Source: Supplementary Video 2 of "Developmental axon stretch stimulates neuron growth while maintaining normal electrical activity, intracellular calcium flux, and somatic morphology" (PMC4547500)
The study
The authors grow dissociated embryonic (E16) rat dorsal root ganglion neurons in a bioreactor. Cell bodies sit on a glass coverslip, and some axons attach to a movable Aclar film. A stepper motor pulls the film away to stretch the bridging axons, and the authors compare this slow stretch with traumatic injury.

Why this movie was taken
It belongs to the real-time calcium imaging of stretched neurons, here at 8 days in vitro. Axons had been stretch-grown to about 1 mm, then rested. Cells are loaded with Fluo-4AM (grey, brighter when free calcium rises). Single-channel fluorescence on an inverted microscope, acquired at 2 Hz; playback may be subsampled. Small steps (2 to 10 µm) are applied every 10 s, with step size increasing each minute up to 18% strain. Printed labels give minutes and axon strain, from 3 min, 5% to 9 min, 18% in the usable frames. The authors added an arrow. Somata may shift as axons are pulled. Scale bar 25 µm.

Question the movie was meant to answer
Does calcium in the cell bodies change while their axons are stretched, and if so, in which cells and when?

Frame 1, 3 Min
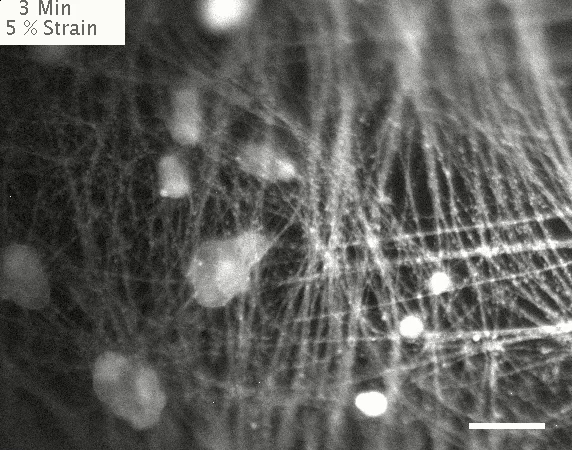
These sensory neurons from embryonic dorsal root ganglia have rebuilt a dense axon network over 8 days in vitro, and the experiment asks whether pulling on those axons raises calcium in the cell bodies. The larger bodies, roughly 20–26 µm across, lie among fine neurites and thicker fascicles that cross in at least two directions; some of these axons presumably reach the towed film, though the frame cannot show which soma owns which axon.

A resting neuron holds free cytosolic calcium near 100 nM, with pumps and exchangers opposing a steep inward gradient. Stretch could admit calcium through mechanosensitive channels, through voltage-gated channels if it triggers firing, or through torn membrane; release from internal stores could add to it.

At 5% strain, the larger bodies have moderate Fluo-4 signal, and the axons look continuous, with no obvious widespread beading or breakage. The central and lower bodies already contain brighter rounded lobes about 8–10 µm wide, so each may be a soma with its nucleus, or a small cluster of neurons or of a neuron with glia. These look like intact cells without gross calcium overload, but one frame cannot establish a baseline, since Fluo-4 brightness also depends on dye loading, cell thickness and focus. The small, round, saturated bodies, about 8–10 µm wide, are probably dying cells or rounded non-neuronal cells, so their brightness is not evidence of a stretch response.

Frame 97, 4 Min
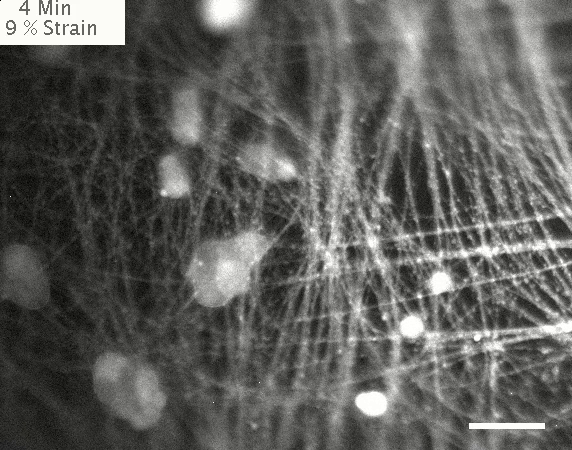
The neurons hold their somatic calcium steady as axon strain rises from 5% to 9%. No large soma shows a lasting rise in Fluo-4 signal, and the fascicles stay continuous, with only small fluctuations that the small cells share and that follow focus. Any calcium entering the stretched axons is therefore too little, too local or too quickly cleared to raise somatic calcium visibly. Small steps probably let membrane and cytoskeleton relax between pulls, while pumps, exchangers and mitochondria remove modest influx.

The cells and mesh also barely move, by less than 0.2 µm, although 4% more strain on axons about 1 mm long means roughly 40 µm of film travel. The pull is evidently not yet reaching this part of the network: most of it probably falls on the bridging axons outside this view, perhaps taking up slack first, and some cells may have no towed axon at all. Their stillness makes the steady signal easier to trust, but it also means these cell bodies have hardly been loaded so far, so their quiet is a weak test of stretch.

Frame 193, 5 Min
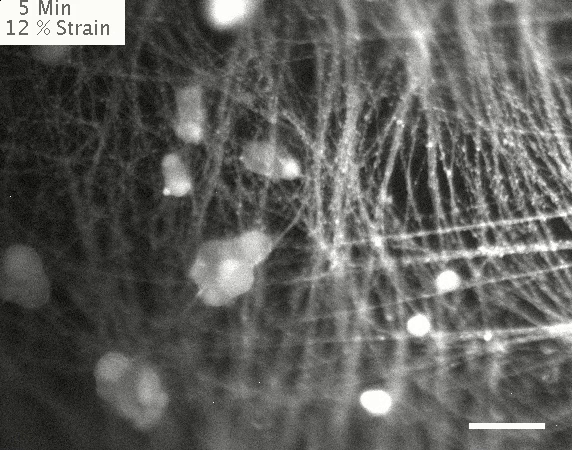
The axon network now passes some of the pull back to its cells, yet the large somata still show no convincing calcium rise at 12% strain. Displacement is graded: the leftmost soma moves only about 0.2–0.3 µm, the central soma about 1 µm in the same direction, and the small round bodies among the long crossing fascicles about 1.5–2.5 µm. The movement begins during the fourth minute, first in the round bodies, and about half of it comes after the fifth minute starts, each step being larger than the one before. Those fascicles are therefore probably towed or tethered to towed axons, and slack in the network may be running out, while adhesion to the glass and neighbouring neurites dissipates the force before it reaches the farther somata.

The bright ends of the small cells and the varicosities on the upper axons become more distinct as the lower network blurs, most strongly for a few seconds early in the fifth minute and then less so. A focus change explains this better than calcium influx. The traceable fascicles remain continuous, giving no sign of gross rupture. Calcium entry, if any, is probably still being buffered locally.

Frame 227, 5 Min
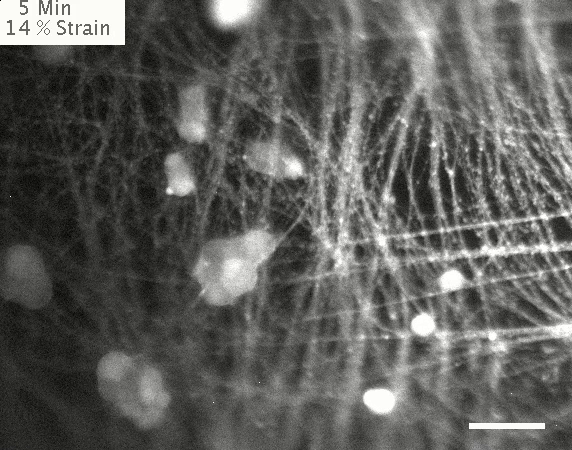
The neurons keep their somatic calcium steady as axon strain goes from 12% to 14%, while the pull reaches further into the network. The leftmost soma, nearly still until now, shifts by roughly 0.6 µm in the towing direction, the central soma by about 1.1 µm, and the round bodies among the long fascicles by about 1.1–1.4 µm. A small whole-field drift could contribute, but it would not produce this gradient, which fits force spreading through adherent neurites and fading with distance.

With axons about 1 mm long, 2% more strain means roughly 20 µm of film travel, so the somata follow only a small fraction of it. The axons and their attachments probably take up the rest, by elastic stretch and viscous slippage.

Most of this movement comes as one jump lasting a few seconds, followed by slow creep, as a motor step transmitted through a viscoelastic network would give. No sustained Fluo-4 rise follows it, so being tugged in this way is not by itself enough to load the somata with calcium. The fascicles stay continuous and their varicosities travel with them without obvious swelling, which argues against gross axonal injury.

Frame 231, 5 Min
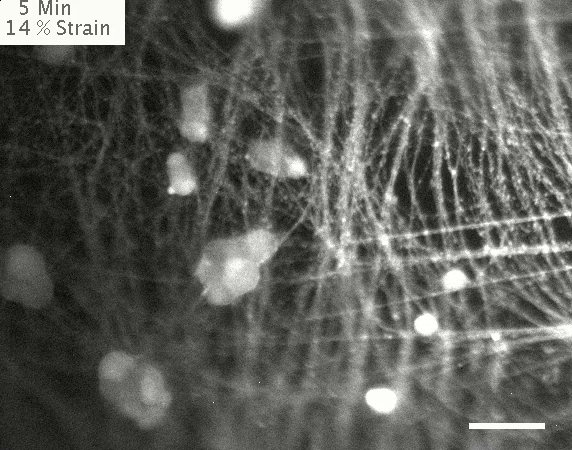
The network keeps yielding in the towing direction while somatic calcium holds steady. The strain label still reads 14%, but it probably lags the individual steps, since the cells have moved on: the long towed fascicles, and the transverse bundles crossing them, have shifted by about 1 µm. The crossing points and varicosities travel together with little change in spacing, so the axons are probably bound to one another by adhesion and carry load sideways instead of sliding freely.

The central soma follows by roughly 0.8 µm, nearly as far as the nearby fascicles, whereas the leftmost soma moves only about 0.3 µm. A thin, straight process links the central soma to the bundles beside it and is a likely tether, though I cannot tell whether it is that cell's own towed axon.

The large somata show no Fluo-4 rise beyond brief field-wide flicker, and the process and fascicles stay continuous. Pulling this soma along with its network has therefore not produced a visible sustained calcium load.

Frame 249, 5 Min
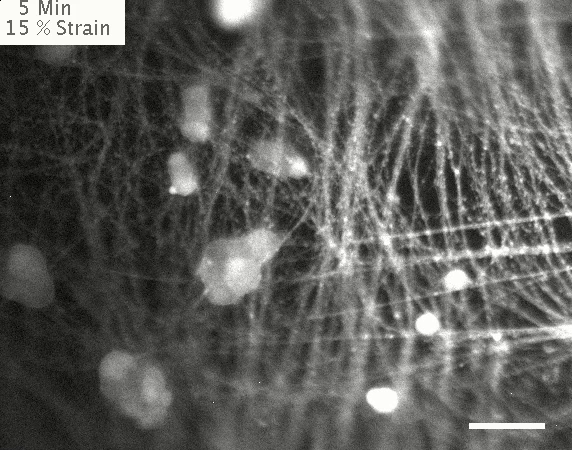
The neurons keep their somatic calcium near its earlier level as axon strain reaches 15%, while the network finishes responding to the last step. The central soma follows by about 0.5 µm with its straight process still attached, the varicosities and round bodies among the fascicles by about 0.5–0.8 µm, and the leftmost soma by about 0.4 µm. More than half of this comes in the first three seconds and the rest as slow creep, which fits load passing through adhesions and cytoskeleton that stretch or slip slightly after each pull. The leftmost soma now moves almost as much as the central one, so the delayed part of the step reaches the far cells more evenly than the jump did.

Fluo-4 binds calcium with a dissociation constant of about 350 nM in solution by the supplier's figure, probably higher inside cells (PMC5072694), so a large, sustained rise from rest should brighten these unsaturated somata. None does, which argues against lasting overload but not against small or brief rises. The clipped round bodies could not show one.

The lower axons and their varicosities sharpen as the upper mesh blurs. This reverses the earlier change and supports a focal shift over new beading or local calcium entry.

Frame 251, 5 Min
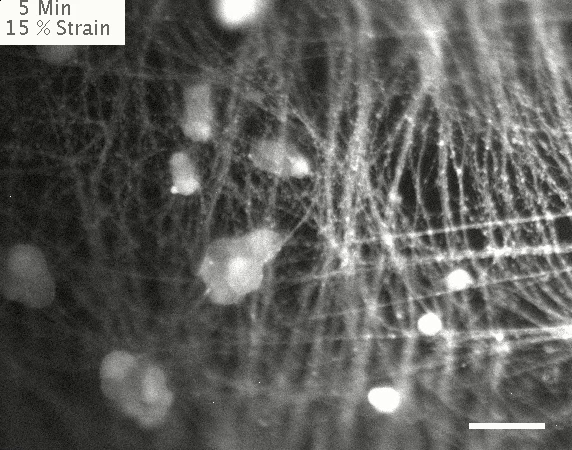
The neurons shift again in the towing direction without a visible rise in somatic calcium: each large soma keeps its Fluo-4 level and internal pattern at 15% strain.

The axon network beside them moves almost as one sheet. Its varicosities, branch points and crossings all shift by about 0.7 µm, with no measurable change in spacing over roughly 60 µm. These axons are therefore mostly being carried along, with little local stretch during this interval. The printed strain probably describes the bridging axons toward the film better than this adherent mesh, where the membrane may be under too little extra tension to open many mechanosensitive channels.

The two smaller cells above the central soma follow by about 0.6 µm, and the central and leftmost somata by about 0.3–0.5 µm. The pull may be recruiting more of the cell layer, although a small whole-field drift could contribute. No traceable axon breaks.

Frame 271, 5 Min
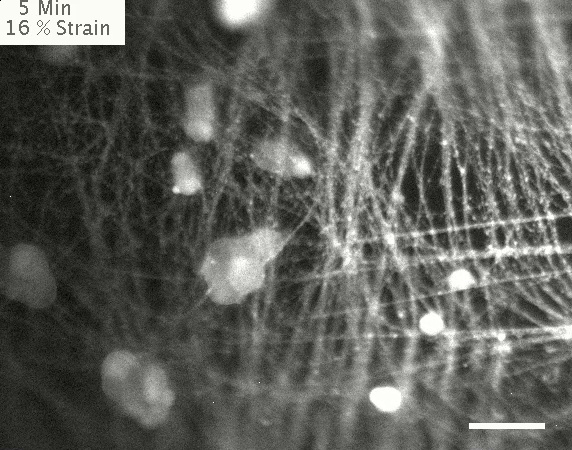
The neurons hold their somatic calcium steady as axon strain reaches 16%, while the cell layer settles a little further in the towing direction. Varicosities and branch points in the upper mesh advance by about 0.8–1 µm, the central soma by about 0.6 µm, and the leftmost and lower somata by about 0.4 µm. Most of this comes in the first four seconds, as the tail of the step just applied, and the axons then creep only slightly. Such a fast part and a slow part are expected if elastic axons take up each pull and their adhesions and cytoskeletal crosslinks then relax. Because the far somata move too, drift could supply part of this, but it would not make the mesh move farther than the cells.

On axons of about 1 mm, 1% strain is roughly 10 µm of film travel, so the cell bodies follow only a small part of it.

No large soma brightens in Fluo-4, and no traceable axon breaks. The upper axons' varicosities soften as the lower fascicles sharpen, again a focus change and not evidence of calcium loss or entry.

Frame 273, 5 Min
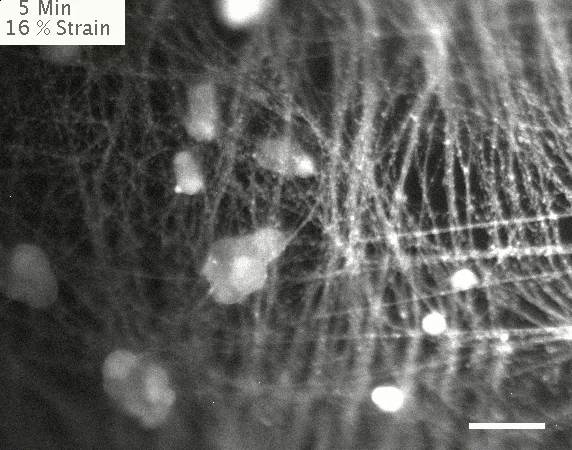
The network jumps another small step in the towing direction within about a second, and the neurons still show no visible rise in somatic calcium. The jump comes about 11 s after the previous one, as expected for the motor's steps, so the axons pass each pull on almost at once. Varicosities and crossings in the axon mesh advance by about 0.9–1 µm and the small cell beside the bundles by about 0.8 µm, while the central soma follows by about 0.7 µm and the leftmost and lower somata by about 0.4 µm. Over the roughly 100 µm from the leftmost soma to the mesh, that difference is an extension of only about 0.5%, so the neurites between them probably need to lengthen or slip very little. Such gentle loading may explain why the somata stay quiet, though the axons closer to the film could be strained far more.

Each large soma keeps its Fluo-4 level, with no sign of the sustained rise expected from a membrane leak or prolonged firing. The upper varicosities look crisper all together, without swelling, so refocusing explains them better than local calcium entry. The traceable axons remain continuous.

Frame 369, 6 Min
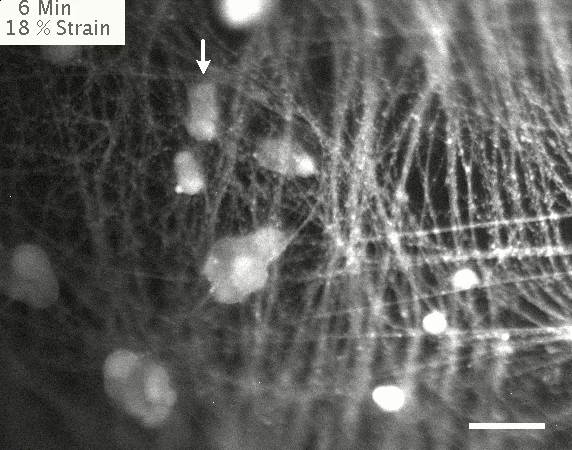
The neurons still hold their somatic calcium steady as axon strain reaches 18%, and the authors' arrow now singles out the small elongated cell above the central soma. That cell shows no Fluo-4 rise yet: its body stays moderately bright, with the same brighter lower end it had before the arrow appeared. If the arrow marks a responder, its response is either still to come or too small or brief to see here, so this interval serves as its baseline.

The network stops being pulled. In the first two seconds the mesh and round bodies advance another 0.3–0.5 µm and the large somata about 0.2–0.3 µm, completing the step already under way. No further jump follows, although earlier steps each carried the mesh about 1.5 µm. Labels have been following each jump by about 5 s, so the change to 17% fits that last step, but the final change to 18% has no visible counterpart here. Either the film had already stopped, or axons and adhesions nearer the film absorbed the last pull. The cells and mesh then edge back by about 0.1 µm, through slight relaxation or drift. A brief focal shift around the end of the step dims and sharpens the small cells together. The central soma's straight process and the traceable fascicles stay continuous, so the highest labelled strain brings no visible rupture or calcium flood here.

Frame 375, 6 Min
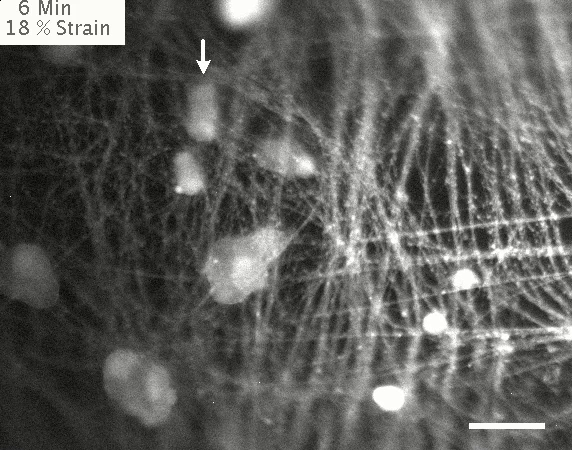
The neurons hold both calcium and position steady over this short interval at 18% strain, so the arrowed cell still shows no response. Its Fluo-4 signal, if anything, looks slightly softer, but the two smaller cells beside it and the upper axon mesh soften too while the lower fascicles sharpen. A small focal shift late in the interval explains this better than calcium being cleared from one cell. The large somata also stay near their earlier levels.

The axon crossings and varicosities keep their places and spacing, without obvious recoil or onward creep, and the traceable fascicles stay continuous. No pull has visibly moved these cells for well over half a minute, so the adhesions and cytoskeleton are simply holding nearly all of the length already imposed. Sustaining that stretch for this long is evidently not enough to raise somatic calcium visibly here, although it does not test how the cells would react to a further step.

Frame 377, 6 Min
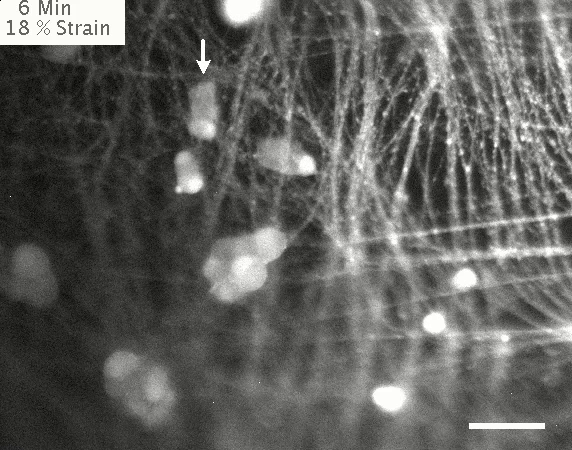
The neurons still show no convincing calcium rise at 18% strain. The arrowed cell becomes slightly brighter and crisper along its whole length, as do the bright ends of its two smaller neighbours, by similar proportions. The upper axons sharpen while the lower mesh blurs, so a change of focal plane explains this better than calcium entering three cells together.

The new plane also separates the central soma's rounded lobes more clearly. It may be a tight cluster of cells, perhaps a neuron with glia pressed against it, or one soma with surface bulges. Blebbing from injury is possible, but the central and lower bodies had such lobes before, and neither brightens as a leaking cell should.

The round bodies and fascicle crossings barely move, so the network is holding its imposed length. The long fascicles stay continuous, although the blur prevents judging the finest lower axons.

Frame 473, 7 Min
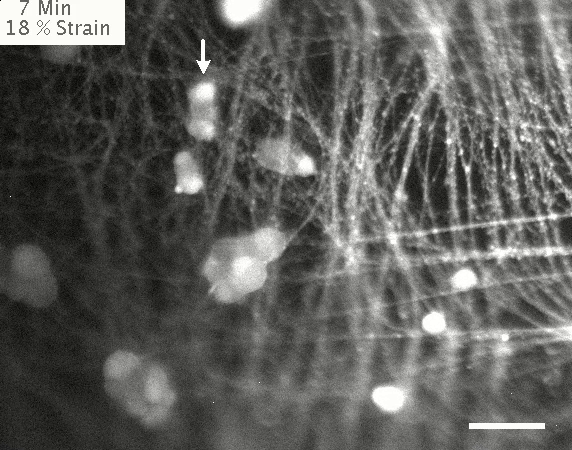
The arrowed cell is the first to respond. Its upper end, dim through the preceding frames at 18% strain, starts to brighten within a few seconds of the seventh minute beginning, climbs most steeply over about 20 s, and levels off at nearly twice its starting Fluo-4 signal. Its brightest points clip, so the true rise is probably larger. The middle brightens only slightly, which may be light or calcium spreading from the upper end, and the already bright lower end does not change. The two smaller neighbours and the large somata show no matching rise, so refocusing alone does not explain it.

A local calcium increase is the likeliest reading, through stretch-sensitive or voltage-gated channels, store release or a small membrane leak. The build-up is slower than a single firing transient would be. Free calcium would normally spread along a cell about 19 µm long within tens of seconds, so a signal confined to one end suggests sustained local entry, a partly separate compartment, or two small cells lying end to end. Local swelling, which puts more dye in the light path, is also possible.

The response begins more than a minute after the last visible shift of the network, and no new pull accompanies it; the cells only drift back slightly. A delayed response to stretch is possible, but this timing gives no direct sign that stretch caused it.

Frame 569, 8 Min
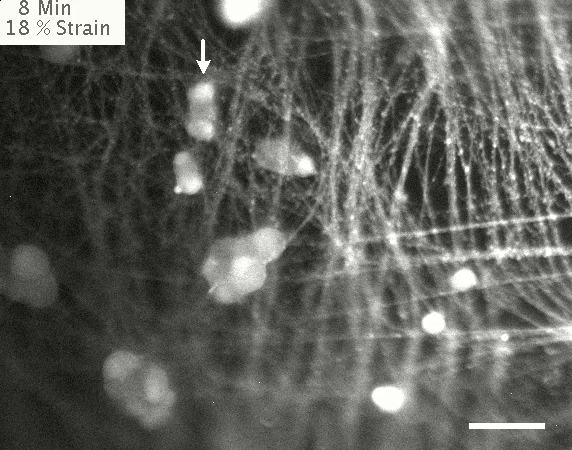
The arrowed cell begins to recover, but in stages. The Fluo-4 signal at its upper end stays near its peak for about 10–15 s, falls over the next 20 s or so to roughly 1.6 times its starting level, and then stops falling. It holds there, near the brightness of the lower end, until a small further rise of about 5% just before the interval ends. The middle, lower end, the bright ends of its two neighbours and the large somata show no matching decline, so bleaching or refocusing is an unlikely cause.

The cell is probably clearing a local calcium load while some entry or release continues. Plasma-membrane pumps would expel calcium while the endoplasmic reticulum takes it up. In other sensory neurons, a shoulder or plateau during the fall of a calcium transient is taken as the mark of mitochondria buffering a large load (PMC3481352), and this pause could have that origin. The late rise could be a weak second release or entry, though it is small enough to treat with caution.

The decline begins while strain is still labelled 18% and the network barely moves, so held stretch alone does not sustain the full signal. Partial recovery makes the membrane leak I raised earlier less likely unless it resealed, and without a visible shape change it also weakens swelling as the explanation.

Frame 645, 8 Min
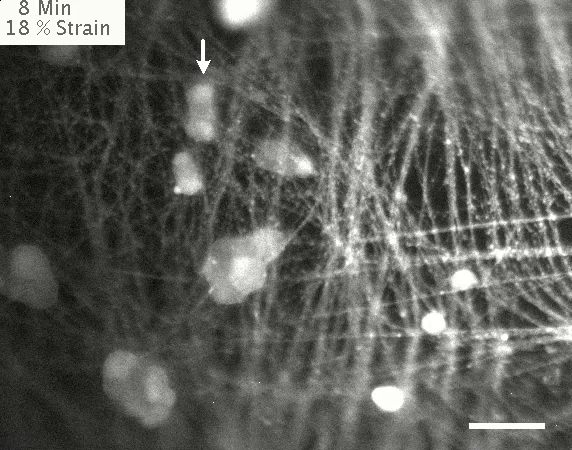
The arrowed cell continues to recover. Fluo-4 at its upper end falls slowly from about the level of its lower end to slightly below it, while its middle and lower end and its two neighbours stay nearly steady. The local calcium load is probably still being cleared by pumps, exchange and uptake into stores. Most of this decline comes before a late focal shift, which softens all three small cells and the upper axons together, so the final drop cannot be credited to calcium alone.

The network keeps its position at 18% strain, with fascicles, crossings and round bodies in place. Recovery under held stretch favours a transient response over progressive injury.

The central soma's lobes merge in the new plane without brightening or changing its outline much. This fits stacked cells or surface bulges at different depths better than blebs forming or retracting. The other large somata still show no calcium rise, so the visible response remains confined to one cell.

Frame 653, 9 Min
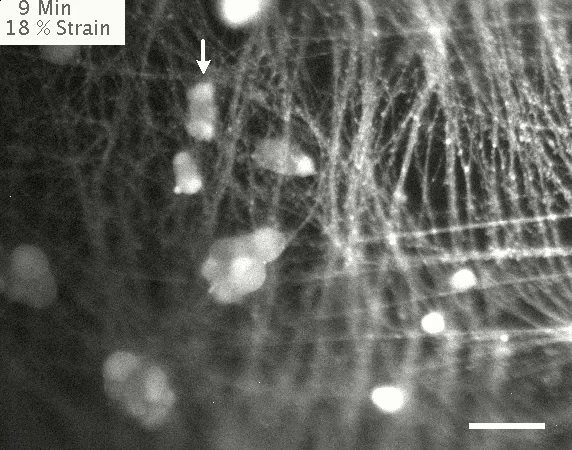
The neurons end this short interval in the same state: the arrowed cell is still part-way through recovery, and no other cell has followed it. Its upper end stays a little below the lower end in Fluo-4 signal, with roughly half of its earlier rise remaining. Final clearance is too slow to see here, because focus swings back and forth within these few seconds and makes all three small cells flicker together.

The central soma resolves into lobes again as the upper axons sharpen and the lower mesh blurs. Its lobes have now faded and returned with focus alone, and the lower soma has kept its own throughout, so they are probably standing structures. Each is about 10 µm wide, so what I called single large somata may be small clusters of neurons or neurons with glia, and blebbing becomes less likely.

Round bodies and traceable fascicles stay in place at 18% strain, without rupture or recoil. The visible somatic response in this field therefore remains one late, local, half-reversed rise, though its trigger is unproven.

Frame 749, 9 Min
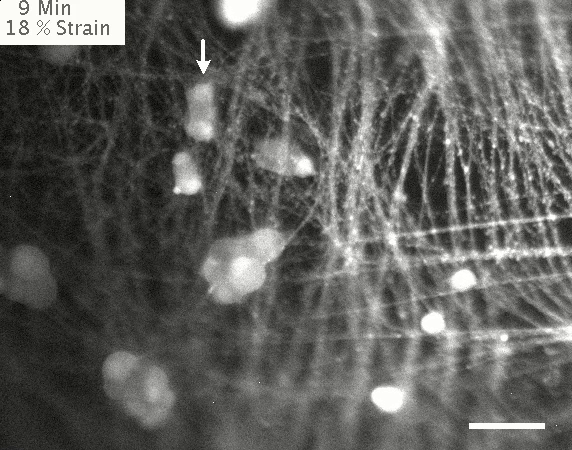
The arrowed cell continues a slow recovery. Fluo-4 at its upper end slips from about 45% to about 35% above its starting level, while its lower end and one neighbour's bright end grow very slightly brighter. The focal plane is stable apart from the first few seconds, so this fall is probably a real loss of calcium and not a loss of focus. Pumps and stores are probably removing the remainder of a local load at a rate that is steadily declining, about 100 s after it began to fall. Some continuing entry, or release from mitochondria, could explain why it takes so long.

The central soma keeps its lobes, and its straight process still runs unbroken to the bundles. Neither it nor the other large somata brighten, and the round bodies and fascicles hold their places at 18% strain to within about 0.2 µm.

Over the usable frames so far, stretch to 18% leaves nearly all cell bodies at a stable calcium level. One cell shows a late, localized and only partly reversed rise. With a single responder and no unstretched comparison here, spontaneous activity remains possible alongside a delayed stretch response.

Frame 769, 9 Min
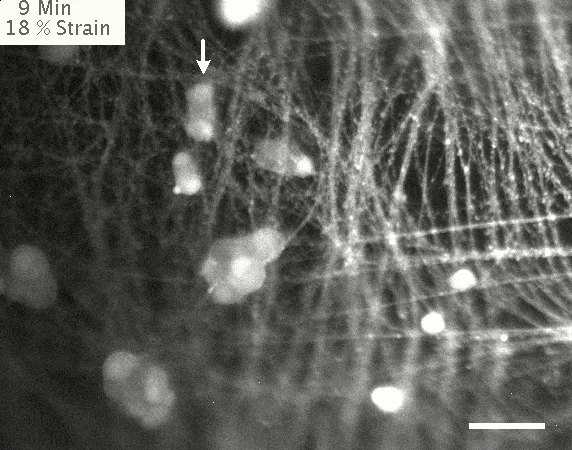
The neurons show no new calcium response and do not move visibly at 18% strain, so the system ends this interval quiet while still holding its imposed length. The arrowed cell's upper end stays below its lower end in Fluo-4 signal and slips by only a few per cent. It remains about 30% above its level before the response, so clearance is still incomplete, or the cell has settled at a higher balance between leak and removal.

The large lobed bodies keep their signal and outlines, and the fascicles, crossings and round bodies hold their places without recoil or rupture. The slight sharpening of the upper left neurites is a focus change.

My earlier assumption that the arrowed body is one cell may be wrong: its two ends, each about 8 µm wide, could be two small cells pressed together, which would easily explain why calcium rose in only one end. If one is a glial cell, a slow rise unlinked to the pull would not be surprising: in the ganglia of living mice, most satellite glial calcium signals arise at arbitrary times, unrelated to neuronal firing (PMC11024818).

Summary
Sensory neurons with stretch-grown axons lie in an adherent neurite mesh, and the towed film pulls on that mesh while Fluo-4 reports calcium. From 5% to 9% labelled strain the cells moved less than 0.2 µm. The pull then reached them in jumps about 11 s apart, which grew until each carried the mesh about 1.5 µm. Most movement fell within minute 5 and was graded: by its end the leftmost soma had moved about 3 µm, the central one nearly 6 µm and the round bodies among the long fascicles 6–8 µm. The last jump came about 50 s into minute 5; the final label change, to 18%, brought no visible shift here. Traceable fascicles stayed continuous, and the large somata held their calcium near baseline. A few seconds into minute 7, over a minute after the last visible jump, one end of the arrowed body began to brighten. It reached nearly twice its starting signal within about half a minute, fell in stages, paused or rose slightly early in minute 8, and was still about 30% above its start when the usable frames ended. Pumps and stores, perhaps with mitochondria, probably cleared a local load slowly.

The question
Partly answered. Most cell bodies show no visible sustained calcium rise from 5% to 18% strain: the large somata changed by only about 5–15% over the whole movie, mainly together with focus, and showed no separate transient above a few per cent. One small arrowed body responded, in one end, during minute 7, when the network was no longer visibly being pulled. The movie does not show that stretch caused it, because there is one responder, no unstretched control here, and no proof of which cells own towed axons. The contrast is the study's traumatic-injury movie, where the measured bodies brighten together within about two seconds, by about 1.2- to 1.7-fold. Rapid stretch of 40–60% also drives calcium into such axons in other work (PMC10090399), whereas strain here rose only about 1% every 11 s, so slow loading may be what spares these cells. Small or brief transients, and responses in the saturated round bodies, could be missed.

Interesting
1. Calcium rose in only one end of the arrowed body. This could mean local entry in one cell, or two cells pressed together, perhaps neuron and glia. I am confident of the localization but unsure of the cause. Membrane and nuclear dyes with confocal calcium imaging would separate these; channel blockers and calcium-free medium would test the source, and an unstretched recording would show how often such rises occur spontaneously.

2. Displacement fades away from the towed fascicles. Between leftmost soma and round bodies the layer lengthened by roughly 3–4%, against a 13-point rise in labelled strain, and nothing moved until about 9%, so slack and the adherent network may shield somata. The gradient is clear; shielding is a guess. Bead tracking and weakened adhesion would test it, asking whether more somata respond.

3. The field slipped back by up to 1 µm between 6 and 9 min, at about 0.2 µm per minute in most places. Axons or adhesions nearer the film may have been relaxing, but the nearly even, steady rate, unlike the graded pull, points at least partly to stage drift. Fixed markers on the glass and force measurement after the last step would decide.

